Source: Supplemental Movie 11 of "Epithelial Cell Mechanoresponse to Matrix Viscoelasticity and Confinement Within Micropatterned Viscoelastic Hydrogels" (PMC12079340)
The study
The authors make fibronectin-coated polyacrylamide hydrogels that are soft (about 0.3 kPa) or stiff (about 3 kPa), and either mostly elastic or viscoelastic (relaxing stress over time). They ask how these properties affect single human breast epithelial cells (MCF-10A).

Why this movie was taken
It is one of four live actin movies, one per gel type; this one is listed as the soft elastic gel. It shows a single MCF-10A cell on an unpatterned gel, labelled with the live dye SPY555-FastAct (grey), which the authors use to mark fast-polymerizing actin filaments. Confocal fluorescence, 40x oil objective, 37°C and 5% CO2, single panel. Images were acquired once per second for 2 min; the file has 35 frames and its printed clock (mm:ss) runs from 00:00 to 01:57, so about 3.4 s between frames. Scale bar 10 µm. The gel type comes from the movie list, not from a label in the frames.

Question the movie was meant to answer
How is actin arranged in a cell on this gel, and does it move at the cell edge over two minutes, and if so how?

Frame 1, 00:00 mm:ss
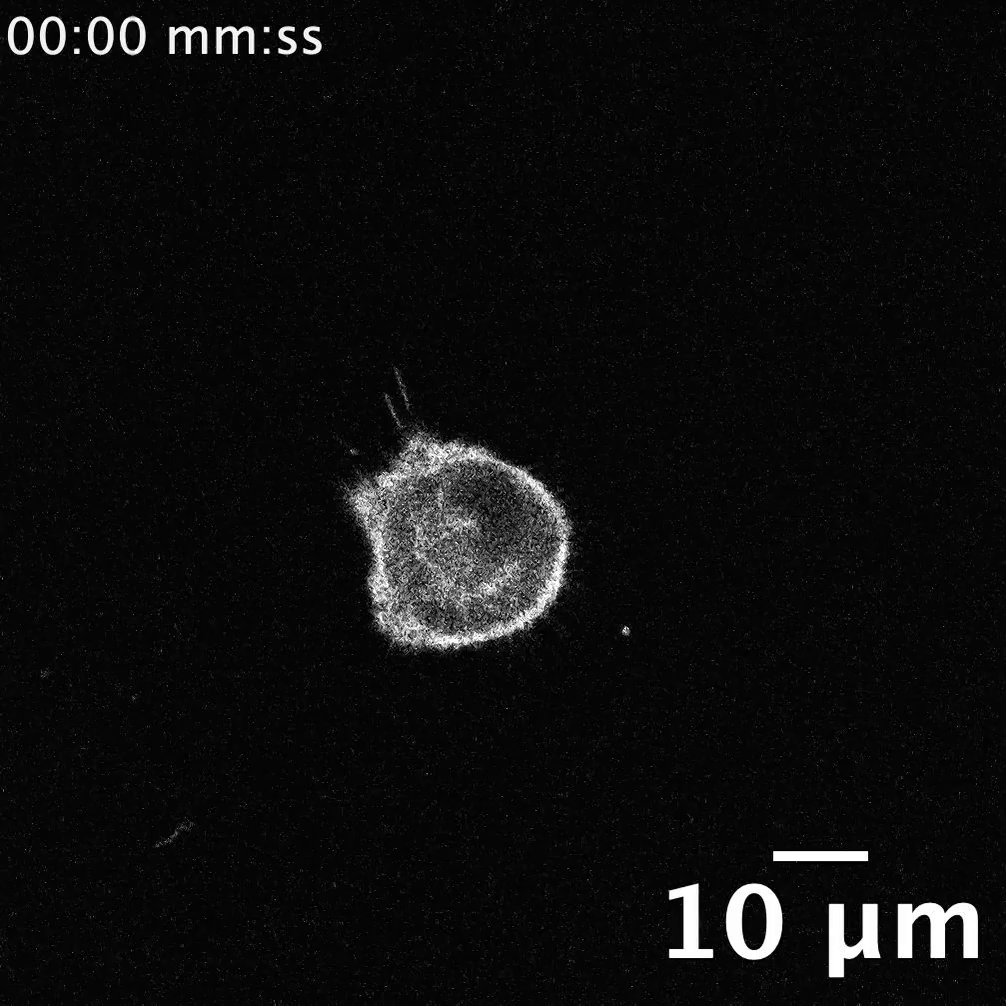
A single MCF-10A breast epithelial cell sits on fibronectin, which its integrins can grip and link to actin. Beneath the membrane, a thin actomyosin cortex holds tension and rounds the cell up, while branched actin polymerization can push out ruffles or lamellipodia and bundled actin can push out filopodia. Which of these dominates depends partly on the substrate: in other work, cells on soft elastic gels build little traction, so adhesions stay small and stress fibres and spreading are limited. The movie asks whether actin at this cell's edge moves within two minutes, at a time scale suited to polymerization and retrograde flow.

At the start the cell is compact, about 23 µm across, and FastAct marks mostly a continuous cortical ring, with no stress fibres crossing the interior. The cell is not symmetric, though. Along one side the actin belt widens into two diffuse corners, probably small ruffles or protrusions, while the opposite edge is convex, as expected of a cortex under tension. Two thin, straight actin processes reach about 6 to 7 µm and 4 µm beyond one corner, and an actin spot with a faint outward tail lies in the notch between the corners; all could be filopodia or retraction fibres, and only their movement can help tell. Fainter arcs inside may be actin around the nucleus or folds of the upper surface.

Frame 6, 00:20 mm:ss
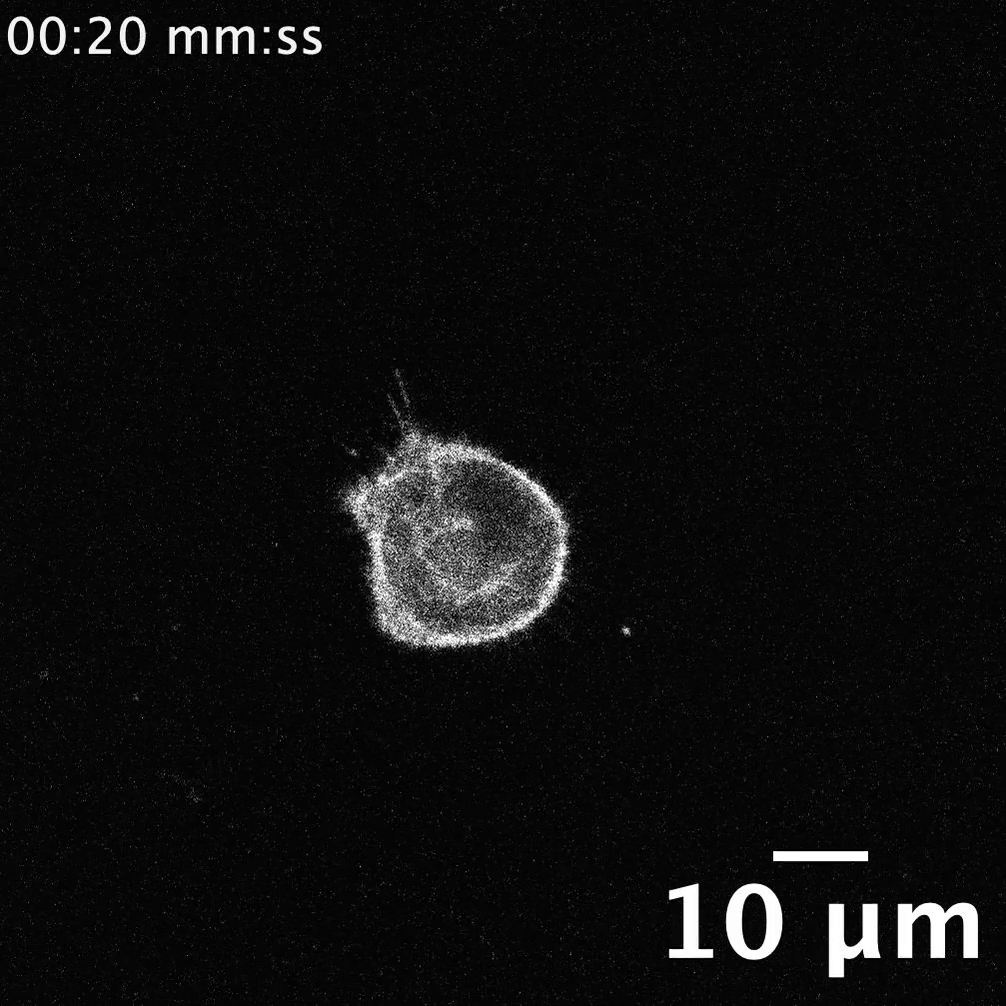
The cell is remodelling actin locally while its overall shape holds, which fits cortical tension balanced against small, confined assembly. Between the two corners, the diffuse actin belt has resolved over about 20 s into a thinner arc with a ruffled fringe outside it. An inward strand has become clearer from about 00:10, so arc and strand now border a small actin-poor pocket. This could be a fold or bleb-like bulge of the upper surface acquiring its own cortex, or a vesicle or shifting ruffle crossing the optical section; a single plane cannot separate these. The corners edge outward by roughly half a micrometre, while the opposite convex cortex, which carries faint, fine spikes a few micrometres long, barely moves. This is therefore local protrusion rather than whole-cell contraction.

The two thin processes keep their tip positions, but the base of the shorter one drifts about 0.5 µm toward its neighbour as the corner beneath them sharpens. Steady tips suggest attachment to the fibronectin, favouring retraction fibres or anchored filopodia over actively growing ones, with the base carried by the moving corner, although 20 s is too short to decide.

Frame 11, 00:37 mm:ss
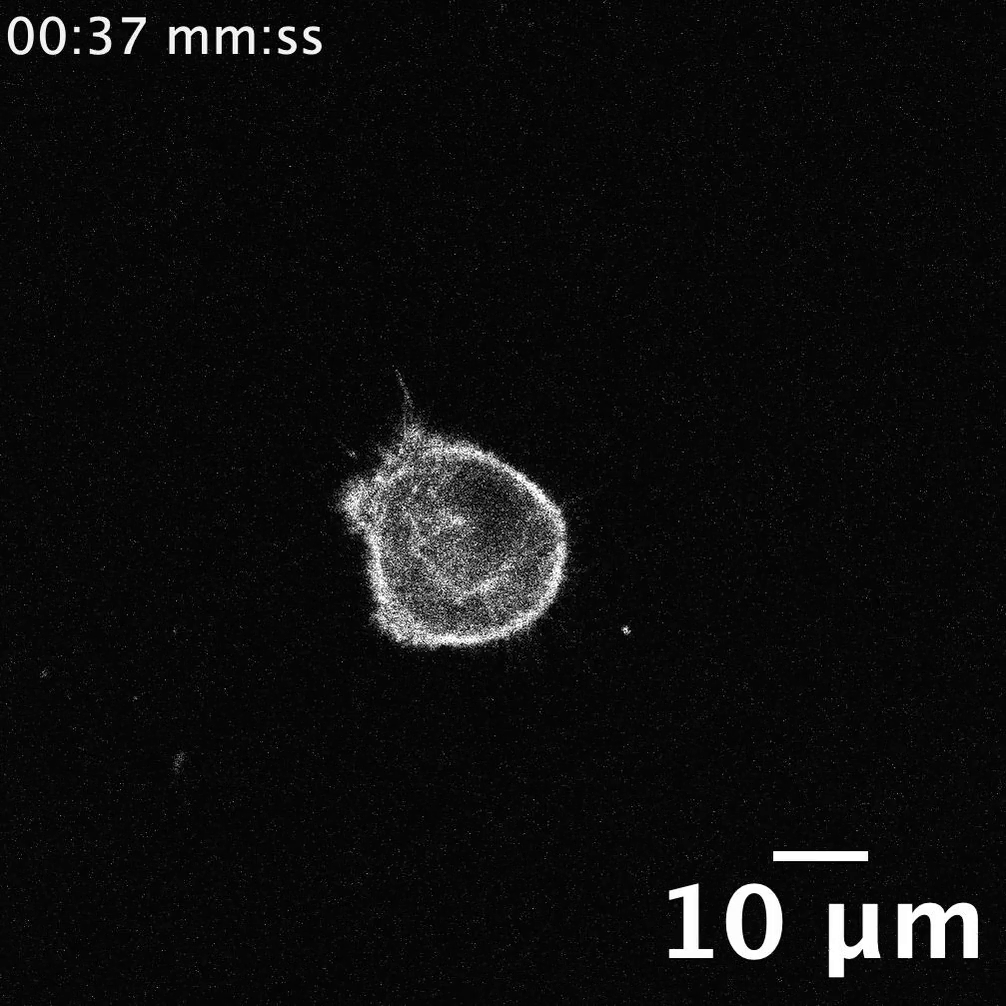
The cell keeps turning over small actin structures at its protrusive side while that side creeps outward. The shorter thin process disappears as a separate strand between 00:21 and 00:27. Losing about 4 µm in 6 s is far faster than lamellipodial retrograde flow measured in other cells (0.5 to 7 µm per minute [PMC2535565]), so its tip probably detached and recoiled, it swung against its neighbour and zippered, or it left the optical plane. The longer process keeps its tip in place but now bends near its middle. That supports a tip attachment, and the kink would fit the two strands joining there, as their converging bases already suggested.

The inward strand I described fades after about 00:21 and leaves only scattered actin spots, so the pocket was short-lived. This favours a passing fold or ruffle, or a bulge changing height, over a lasting compartment. Meanwhile the neighbouring corner rounds into a broader, actin-rich lobe and pushes out by up to about 1 µm, probably a ruffle fed by branched assembly. Part of the convex cortex on the other side begins to recede by a few tenths of a micrometre, so the cell is shifting slightly toward its ruffles. No stress fibres form.

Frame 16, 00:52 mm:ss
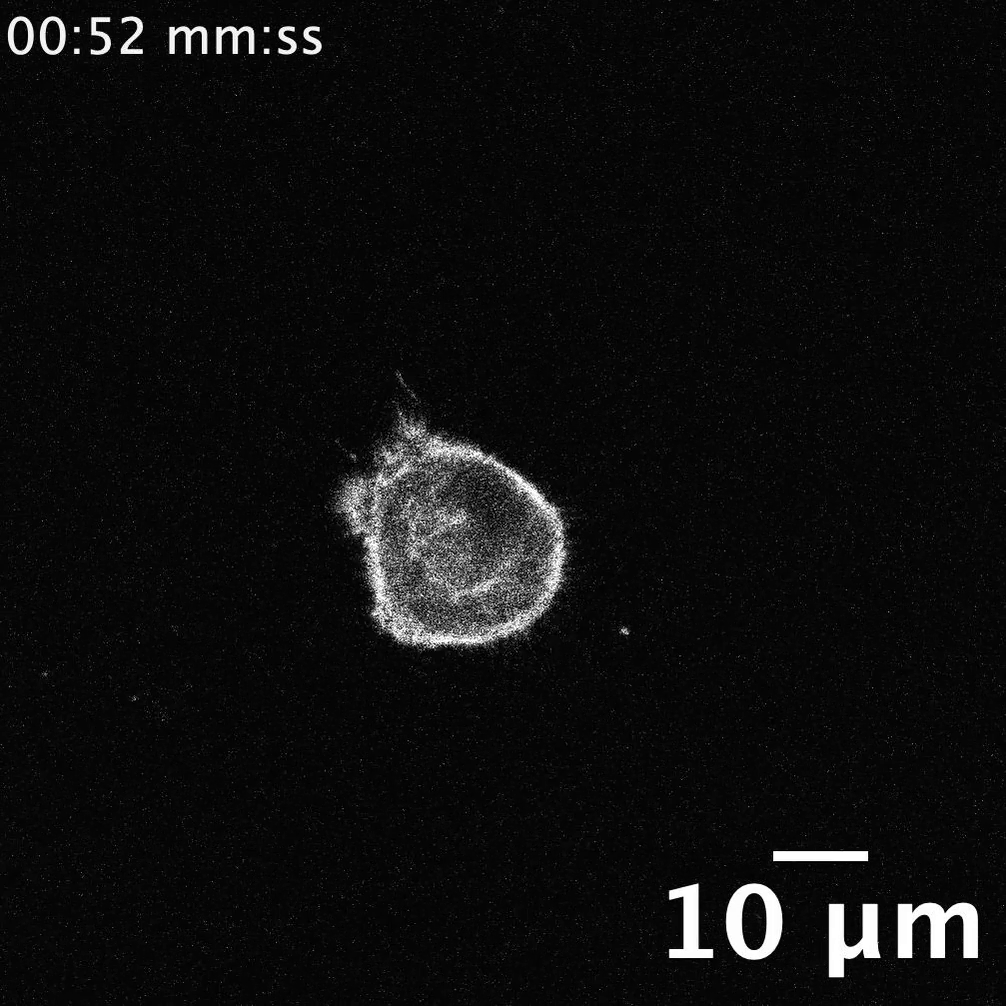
The cell is still building and reshaping actin outside its cortex and is shifting slowly toward the side where it does so. The rounded lobe fans outward by roughly 1 µm at most and becomes more diffuse, and the corner carrying the process gains about half a micrometre. Beneath the lobe and partway toward that corner, a cortical band is easier to follow, but it stops short of the convex cortex. This fits branched-actin ruffles projecting from a cortex that is mostly intact. A bleb seems less likely, because it would initially lack actin and usually have a smooth, rounded edge. The internal hook and lower arc, present since the start, keep their shape but have moved about 0.6 µm toward the ruffles, and the convex cortex behind them has flattened by a similar amount. The whole cell body therefore seems to be moving.

The remaining long process keeps its tip within about 0.3 µm, but its middle swings sideways and its distal part no longer runs straight into the base, where a short actin tuft has grown. The tip is probably still anchored while the base moves. The actin spot in the notch has slid about 0.5 µm toward the cell, so it may be a strand being drawn in, or gel being pulled.

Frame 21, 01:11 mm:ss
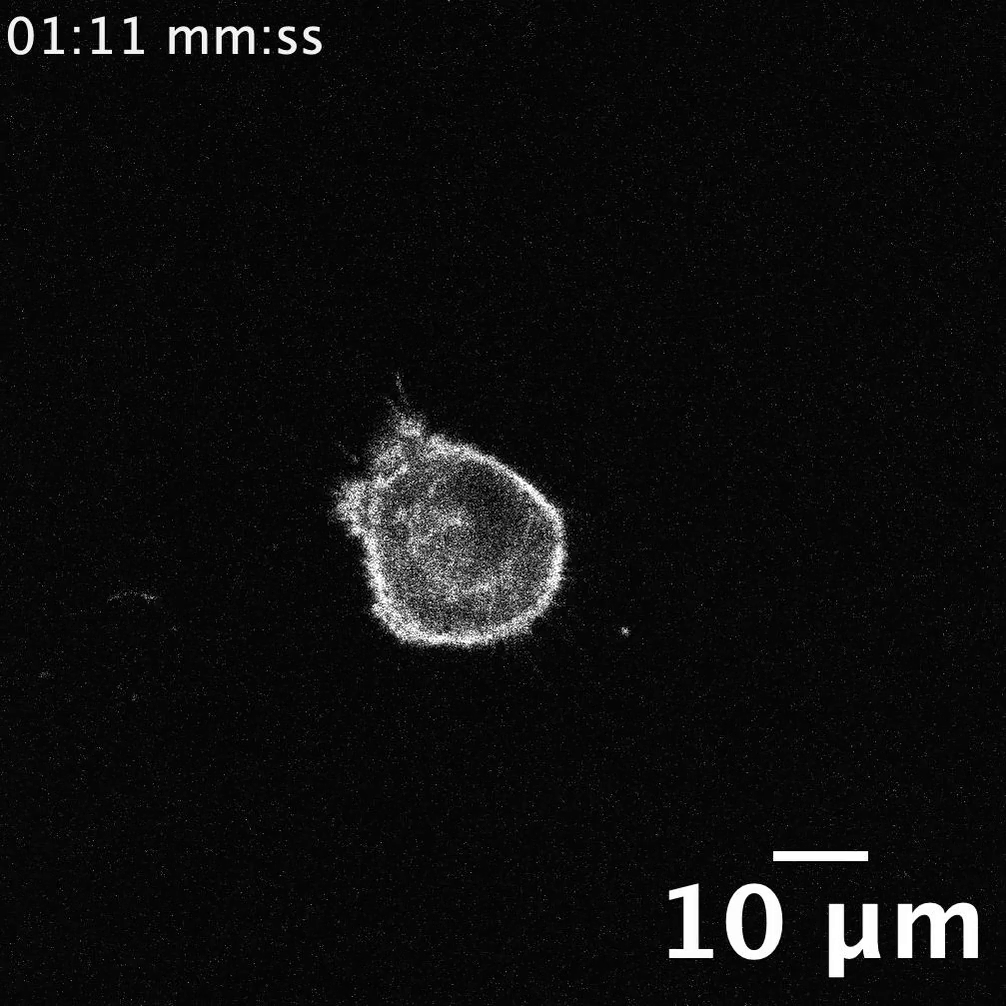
The cell keeps adding actin in the narrow zone between its two corners, and the corner carrying the process pushes out by up to about 1 µm, while the convex cortex opposite now holds its position. The fringe outside the cortical band fills in and thickens by 01:07. The band beneath it looks like a short, bright, uneven segment that still ends before it reaches the convex cortex. This probably reflects new branched actin in a ruffle, with the cortex and ruffle base folding together; a change in height through the optical plane could look similar. The lobe at the neighbouring corner becomes lumpier but advances no further, so the two corners protrude independently.

The long process pivots about a nearly fixed tip: its lower part swings back by roughly 1 µm, reducing the kink, and a short strand appears beside it near the base. This strengthens the case for an anchored tip with a mobile base, and shows that the earlier bend was reversible. The internal hook and arc keep their contrast, and one faint, thin strand lies just inside the convex cortex, probably part of the same internal contour. No stress fibres emerge.

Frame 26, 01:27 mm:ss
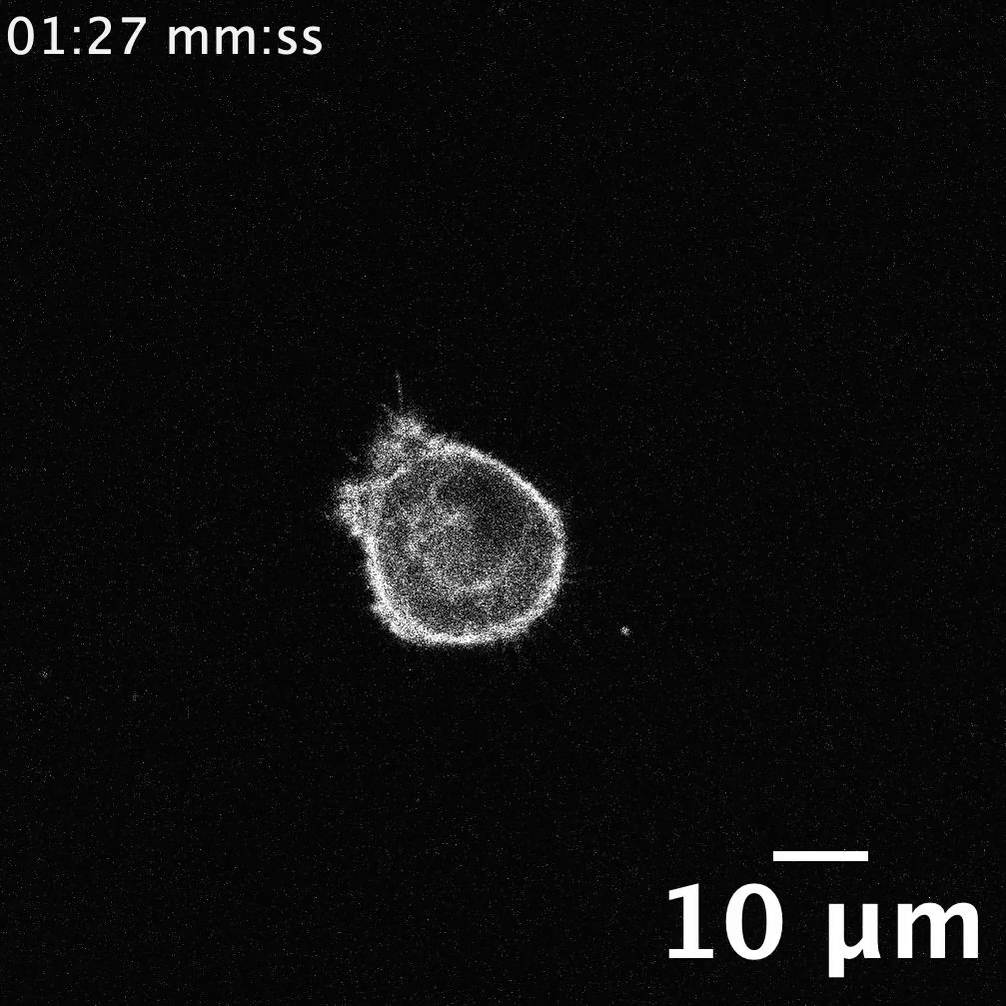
The cell closes the gap in the cortex beneath its ruffles while its outline changes little. The short, uneven segment between the two corners becomes a smoother arc by about 01:21 to 01:25, joining the convex cortex on one side and running under the neighbouring lobe on the other. Actomyosin is probably being reassembled or pulled taut there, although a small height change could also bring more of the band into the plane. The recovery suggests a cortex that is locally renewed rather than permanently lost.

Outside it, the corner ruffle looks softer and broader and gains only a few tenths of a micrometre, and the lobe separates into an outer actin rim and the cortex behind it without advancing. Assembly is therefore probably balanced by retrograde flow or disassembly for now, but no actin feature inside the ruffles can be tracked inward to show flow.

The long process straightens with its tip still in place, again consistent with an anchored tip and a mobile base. The internal hook and arc persist, and a stub of the inward strand stands out again in the place where it faded earlier. It is probably a fold or bundle that moves in and out of the plane rather than one that was dismantled.

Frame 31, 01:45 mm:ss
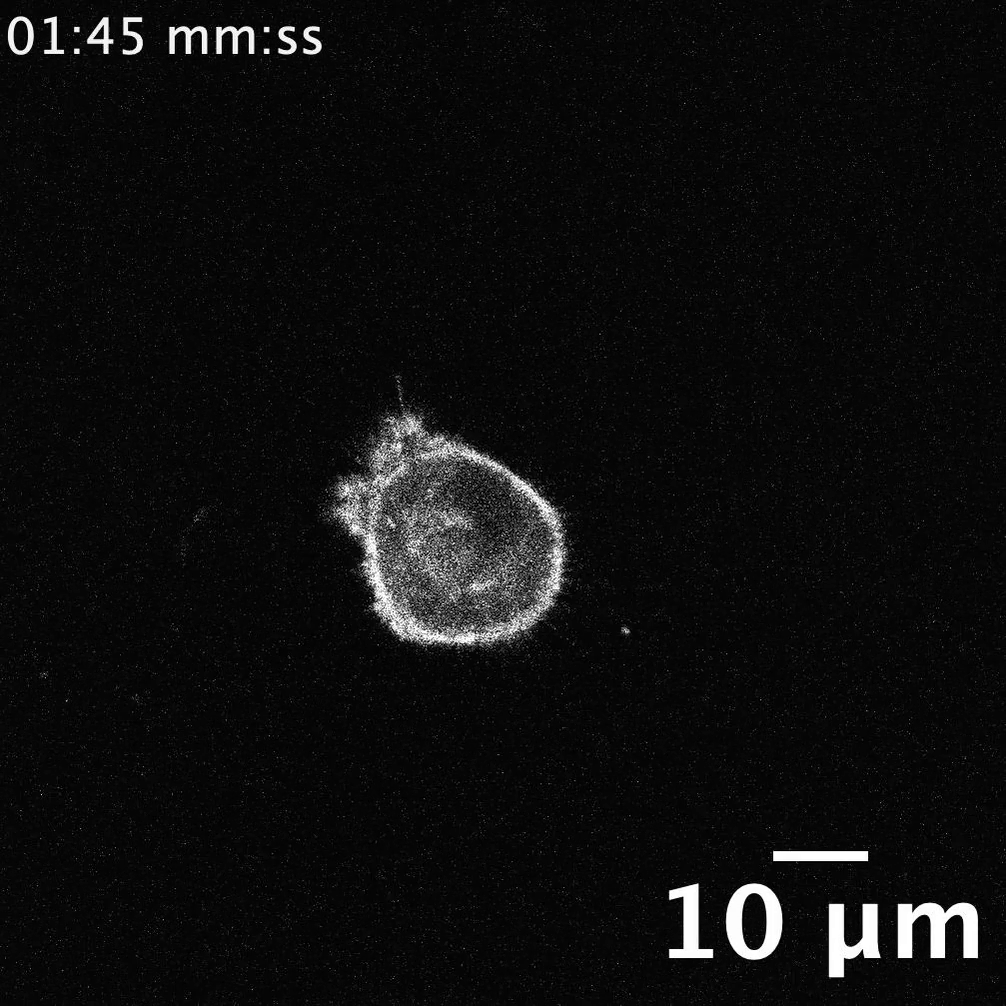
The cell maintains its actin protrusions, rearranges them internally and lets them creep outward by about half a micrometre at the two corners. The lobe loses much of the separation between outer rim and cortex that I noted at 01:27, filling into a lumpier mass. The corner ruffle, meanwhile, shows a small actin-poor gap between its outer actin and the cortex. These opposite changes fit ruffles folding and refilling locally, probably through branched assembly and disassembly, although small height shifts could contribute. The cortex between the corners stays largely continuous, so its recovery has lasted about 20 s.

The long process remains nearly straight, with its visible tip about 0.4 µm nearer the cell, so nothing suggests growth or outright detachment. The ruffle is now reaching the actin spot in the notch, which it has begun to surround.

Inside, the hook and lower arc persist, and a small spot appears near the cortex behind the lobe by 01:45. The arcs are probably a perinuclear actin contour or stable surface folds; they do not extend into stress fibres.

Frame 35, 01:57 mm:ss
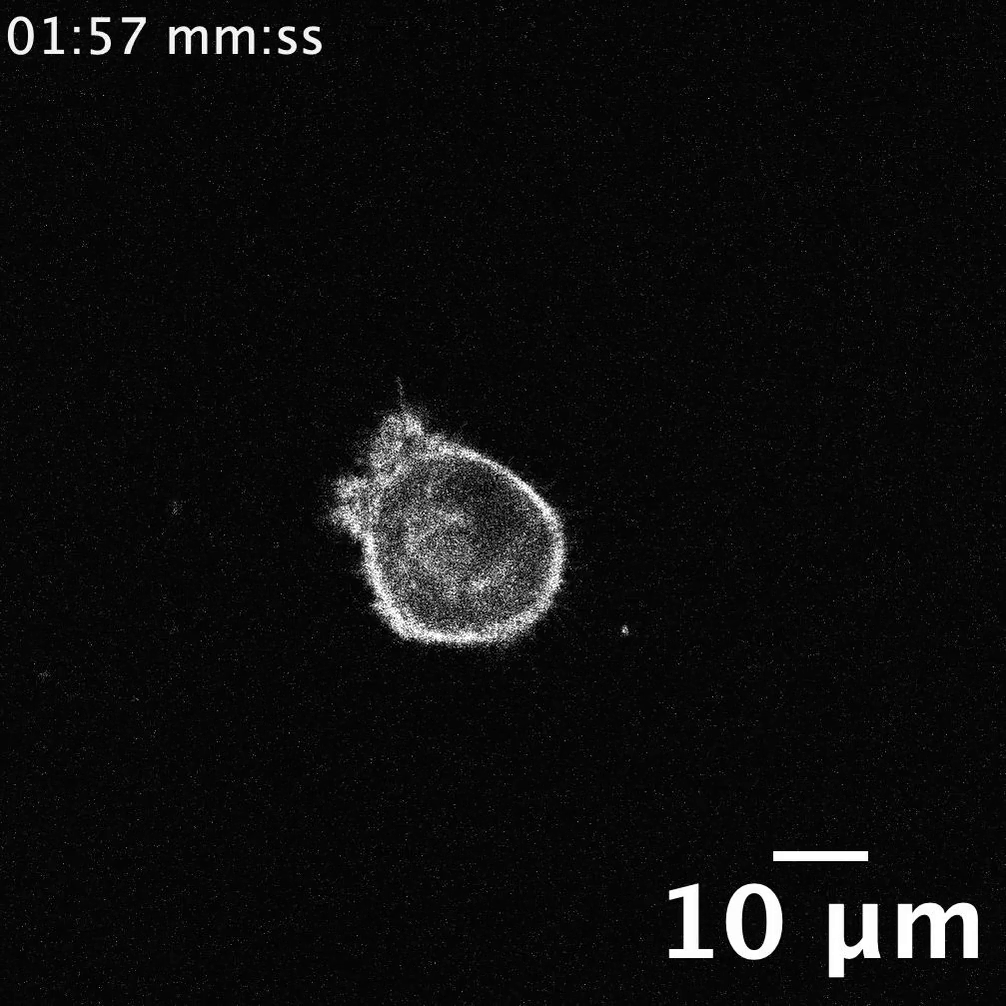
The cell ends the two minutes still compact and held by a convex cortex, but displaced and slightly enlarged toward its ruffles. Compared with the start, the corner ruffle and the lobe each reach about 2 to 3 µm farther out, the section through the cell has grown by about 7%, and the internal hook and arc have moved about 0.8 µm the same way. The convex cortex behind them has receded by up to about 0.9 µm. This is a slow, polarized advance, probably ruffle assembly in front with tension bringing up the cell body. Over the last 12 s the corner ruffle folds into clearer strands around its small actin-poor gap, and the lobe becomes more uneven.

The long process shifts its visible tip by a further 0.2 µm and bends slightly near its base, so it still behaves as a largely anchored strand on a mobile ruffle.

Inside, the hook and arc remain, while the spot behind the lobe fades. No stress fibres have formed. That fits weak traction on a soft gel, but this one cell cannot separate gel effects from a cell that is simply poorly spread.

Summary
This rounded MCF-10A cell keeps an actin cortex, probably under myosin tension, around most of its edge, while ruffles on one side turn over within seconds and slowly advance. At 00:00 it is about 23 µm across, with two diffuse corners, two thin processes and a tailed actin spot between the corners. Between 00:21 and 00:27 the shorter process disappears as a separate strand, and by 00:37 the longer one bends. The cortex beneath the ruffles is interrupted at 00:52 and 01:11 and joined up by 01:27; height changes could contribute. Over two minutes the two corners gain about 2 to 3 µm, roughly 1 to 1.5 µm per minute, and the section grows by about 7%. The internal hook and arc persist and shift about 0.8 µm the same way, and part of the convex cortex opposite recedes by up to about 0.9 µm. The cell body therefore follows its ruffles. No stress fibres form.

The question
The movie answers this partly. FastAct shows actin mainly as a cortical ring with ruffles on one side, fainter internal arcs, fine spikes on the convex edge and no stress fibres. Actin does move at the edge: ruffles fold, fill in and advance (00:37, 01:11 and 01:57), the cortex opposite retreats, mostly between about 00:20 and 00:55, and a thin process bends and straightens (00:37 and 01:27). Within the ruffles, traceable actin bands move outward with the edge; none moves inward, so retrograde flow is not shown, though fast flow could be missed at this frame spacing. One optical plane cannot fully separate assembly from height changes. The companion stiff elastic cell is far more spread, with a broad lamella, but one cell per gel cannot show that softness or elasticity causes the difference.

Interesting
First, ruffling stays at the same two corners and the cell body moves toward them. This could reflect stable polarity, perhaps local Rac and Arp2/3 activity, or simply where adhesions lie. The persistence and shift are clear; the cause is a guess. A Rac sensor, Arp2/3 inhibition and paxillin imaging would test it.

Second, the long process looks anchored, yet its visible tip shifts about 1 µm toward the cell, and the separate actin spot in the notch also moves about 1 µm inward before the ruffle reaches it. A speck beyond the opposite edge stays still, so this is not drift of the whole field. The cell may pull the soft gel, or adhesions may slip; tip fading could explain only the first. I am fairly sure of the shifts and unsure of their cause. Beads in the gel with a membrane and adhesion marker would distinguish these.

Third, an actin-poor area persists off-centre inside the cell, beside arcs that also persist and move with it. It may be the nucleus or part of it bordered by perinuclear actin, or a vacuole; confidence is low. A DNA dye and fast z-stacks would decide, and would show whether the arcs are surface folds.

